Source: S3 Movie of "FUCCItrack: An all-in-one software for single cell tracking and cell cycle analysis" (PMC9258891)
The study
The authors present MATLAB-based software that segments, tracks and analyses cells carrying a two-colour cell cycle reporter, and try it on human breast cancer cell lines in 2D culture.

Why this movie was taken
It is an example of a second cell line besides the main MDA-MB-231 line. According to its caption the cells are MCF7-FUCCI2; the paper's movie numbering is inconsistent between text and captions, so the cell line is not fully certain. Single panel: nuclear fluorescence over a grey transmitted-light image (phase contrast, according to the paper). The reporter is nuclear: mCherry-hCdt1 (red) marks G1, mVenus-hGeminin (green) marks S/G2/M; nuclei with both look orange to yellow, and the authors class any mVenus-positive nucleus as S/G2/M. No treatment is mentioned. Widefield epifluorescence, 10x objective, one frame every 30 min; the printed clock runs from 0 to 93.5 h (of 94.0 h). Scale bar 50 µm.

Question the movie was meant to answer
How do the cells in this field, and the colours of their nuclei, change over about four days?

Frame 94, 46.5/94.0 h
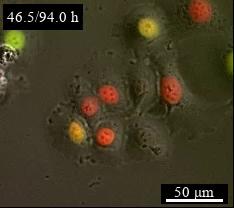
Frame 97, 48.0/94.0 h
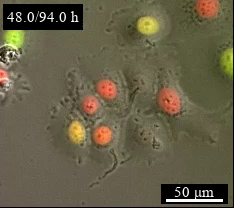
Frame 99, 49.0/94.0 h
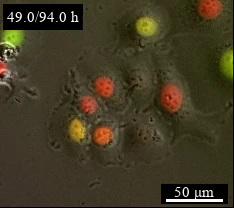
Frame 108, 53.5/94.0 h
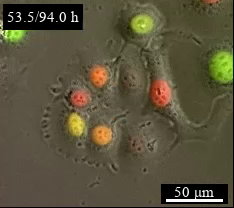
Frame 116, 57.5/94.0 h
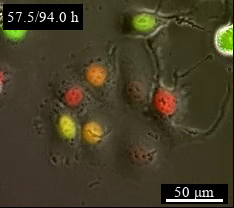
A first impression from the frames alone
No cell born in view after 24.5 h is seen to re-enter S phase, suggesting G1 exit slows in the later-born cells. Seen in the notes and sheets: three island daughters born at 18-24.5 h gain mVenus-hGeminin after about 20, 21 and 25 h. Later-born cells remain mCherry-only or nearly dark at 93.5 h, although the first five have been visible for about 49, 49, 35, 32 and 32 h and two more for about 26 h. The only clear late S entries are a large-nucleus daughter born at 24 h and a bead-carrying cell of unknown birth. Established: crowding, mitogen depletion and p53-p21 signalling can each prolong G1. Inference: the field moves toward longer G1 or quiescence. The sample is small, and two early-born cells also had very long G1, so birth time is not the only factor.

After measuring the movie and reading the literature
Later-born cells not seen leaving G1
In a four-day film of a few cells said to be breast cancer MCF7, none of the 11 later-born cells that could be followed from birth was seen to start DNA replication, but only seven, from four mothers, were watched long enough to be informative, so a real slowing is not shown.

First, what is missing. To say that later-born cells leave G1 more slowly needs full-field tracks, follow-up beyond 50 h, replicate wells, and medium, light and p21 or CDK2 controls. None exists here, so the interpretation cannot be decided.

The bare observation holds: 0 of 11 late-born cells that could be followed gain mVenus while in view, against 4 of 6 born at 18-24.5 h. The same measurement picks up entries at 76.5 and 81.5 h, so a late signal would be seen. But only seven late-born cells, from four mothers, reach about 26 h. The rest are 20.5 or 8 h old. The 61.5 h pair vanishes under the clock at about 26 h of age, not 32 h. A top-edge nucleus also turns orange at about 65-72 h. It is probably an early-born cell returning, but its identity is inferred.

Evidence for slowing is nominal. Permuting birth families gives p=0.036, with a time cut chosen afterwards. S entry per G1 cell-hour at age 20 h or more falls after 52 h (p=0.024; 0.07 with the top-edge entry). mCherry rises more slowly in late families (p=0.07). These go against my reading and I do not dismiss them.

Evidence against is as strong. One late-born cell entering an hour after it was last seen, or the top-edge nucleus proving to be late-born, moves p to 0.12-0.19. Two of six early-born cells also had very long G1, 52.5 h and at least 75.5 h, the latter beside a sister that entered at 21 h. Among cells at least 33 h into G1, entries are 3 in 65.5 cell-hours before 52 h and 3 in 133 after (p=0.40). The oldest late-born pair, at 49 h, has not yet reached the age at which an early-born cell entered. Comparing like cell types leaves p=0.14 and 0.32.

Causes are untested. Crowding fits poorly: the longest-watched non-entering pair had two or three neighbours, while a pair with five entered, although two other late pairs were crowded.

The paper does not analyse birth time. Its one MCF7 figure shows a faster cell, and its guide foresees cells that never leave G1. Spontaneous G0 and discordant sisters are known in cancer lines, with asymmetric MCF7 divisions cited, and in RPE1. Best reading: familiar G1 variation seen through heavy right-censoring, in one small field.

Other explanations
1) Real G1 lengthening from culture conditions (about 18%). For: p=0.036, lower entry rate after 52 h, slower mCherry rise. Against: three cells enter S at about 65-82 h in the same medium; only 1,500 cells were seeded per well, at a density chosen to stay subconfluent. Medium change: none mentioned in the passages read; untested.
2) Crowding (about 5%). For: nuclei in view rise from 5 to 15; the G and H cells have 4-6 neighbours within 55 px. Against: the D cells, the longest-watched non-entering pair, have 2-3 (one has 1 at 80 h), while B had 5 and both B cells entered. No formal density regression: too few cells.
3) Cumulative light or inherited p53-p21 signalling (about 10%, inferred). For: both channels at 100% LED, 300 ms, every 30 min. Against, for mother S/G2 length as a marker: D's mother spent about 33 h in S/G2/M, but B1 spent 35 h and the top cell about 65 h. No dose control or reporter.
4) Detection or display artefact (about 2%). Against: entries at 76-82 h are detected and background drifts only from 24 to 17 counts.

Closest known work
Nearest, opened: PMC8703172. It reports that cultured cancer cells spontaneously enter G0 of varying length under normal conditions and that one daughter of a pair may arrest while the other cycles; it cites asymmetric divisions in MCF7 (about 1% of divisions in the cited work). Same: spontaneous long G1/G0, discordant sisters like A1/A2. Differs: mainly prostate cells, G0 reporter, no birth-time trend noted in the passages read.
Opened: PMC5364389. 21% of unperturbed RPE1 G1 cells accumulate p21 and arrest; sister G1 lengths correlate. Differs: cell type, p21 measured.
Opened: PMC10359942. Glucose withdrawal in the mother biases daughters to quiescence through p21. Differs: imposed stress, RPE1.
Not opened: PMC10620154, light-induced mitotic prolongation.
Left as new: only the untested hint that later birth in this one field goes with later G1 exit.

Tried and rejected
Missed weak mVenus (rejected). Repeated frames (none evident: minimum frame difference 1.9 counts). Crowding as sole driver (not supported; G and H are crowded, D is not). Long mother S/G2 as predictor (not unique to D). Matching by cell type removes significance: island A/B against G/H/I p=0.14; large-nucleus C against D/E p=0.32, both underpowered. Family-level mCherry slope p=0.07.

